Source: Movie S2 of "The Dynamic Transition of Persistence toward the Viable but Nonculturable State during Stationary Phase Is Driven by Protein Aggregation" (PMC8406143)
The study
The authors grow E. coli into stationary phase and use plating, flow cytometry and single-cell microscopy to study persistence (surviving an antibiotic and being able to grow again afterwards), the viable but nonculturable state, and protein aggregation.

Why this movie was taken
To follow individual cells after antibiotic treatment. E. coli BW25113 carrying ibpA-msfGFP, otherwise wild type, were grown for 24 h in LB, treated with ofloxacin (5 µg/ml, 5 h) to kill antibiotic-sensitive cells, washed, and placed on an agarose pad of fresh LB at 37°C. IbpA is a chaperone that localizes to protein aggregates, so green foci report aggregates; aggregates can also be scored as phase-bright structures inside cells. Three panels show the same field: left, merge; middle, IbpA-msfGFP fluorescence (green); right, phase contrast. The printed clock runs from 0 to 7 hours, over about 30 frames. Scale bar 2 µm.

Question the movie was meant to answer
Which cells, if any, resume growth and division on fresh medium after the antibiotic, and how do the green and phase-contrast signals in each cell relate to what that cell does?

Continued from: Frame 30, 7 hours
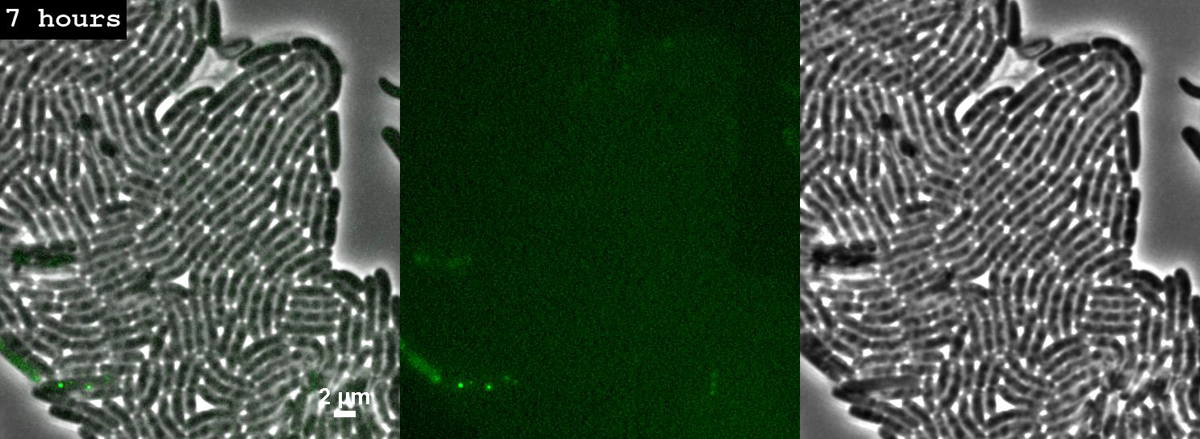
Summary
Fresh LB restarts metabolism in starved, ofloxacin-treated cells. Survival then probably depends on repairing DNA breaks before division. At 0 h, four of eight whole cells carry IbpA foci. By 1 h the foci have faded and most cells elongate, consistent with DnaK/ClpB-driven dissolution, though bleaching may contribute. By 2 h several cells filament without septa, probably under SOS. Fates then split. Three cells lose their dense cytoplasm, one each at about 2, 3 and 4 h on the printed clock. An IbpA-rich filament and a bent cell stop growing at about 2 h as new foci form, and a thick short cell stops with them. The smallest cell grows slowly until about 3 h, then stalls. One filament resumes division at about 3 h, first near its ends and by 5 h through its middle. The first daughter from each end never divides in view, but later daughters divide almost normally by 6 h. Their files buckle, then merge into a sheet by 7 h. IbpA stays mostly dim in the dividing cells.

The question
Partly answered. Of the eight cells, only one visibly resumes sustained division (3, 5–7 h). Traced back by position, it carried a polar focus with a phase-bright spot at 0 h, so an initial aggregate did not prevent survival. Both signals disappeared before it filamented. The other three focus-bearing cells ended as two arrests with new foci (2–7 h) and one ghost (4 h), whose focus had faded long before it lysed. The four cells without clear foci gave two ghosts (2 and 3 h) and two arrests, one with weak IbpA later. Persistent bright foci thus accompany non-growth, but eight cells cannot establish cause, and arrested cells may be dead or dormant.

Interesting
1. Aggregation returns after waking. The filament and bent cell lost their early foci, elongated, then gained new ones as growth stopped. A pale half of the surviving filament and a long cell at its edge also gained weak foci as they failed. Energy loss may drive this: the SOS-induced toxin TisB depletes ATP and causes aggregation after DNA damage in other work (PMC11575346). The sequence is fairly secure, its cause uncertain. Test: image IbpA with SOS and ATP reporters, and compare *clpB* and *tisB* mutants.

2. The survivor divides near its ends before its middle, and its products differ. The first daughter from each end stays arrested, and one half of the filament fails, while later daughters multiply. Damaged DNA may be left in some products, as reviewed for fluoroquinolone filaments (PMC12787295). The order and fates are well supported, the mechanism a guess. Test: image labelled nucleoids, FtsZ and a *sulA* reporter, and track RecA foci.

3. Failure takes two forms: abrupt cytoplasm loss at staggered times, and arrest with a dark, apparently intact cell lasting hours. One ghost was still growing slowly just before it lysed. The staggering may reflect when each cell meets lethal damage; the arrested cells may be dormant or dead. The difference is clear, viability unknown. Test: add propidium iodide and a membrane-potential dye, and follow isolated arrested cells for longer.

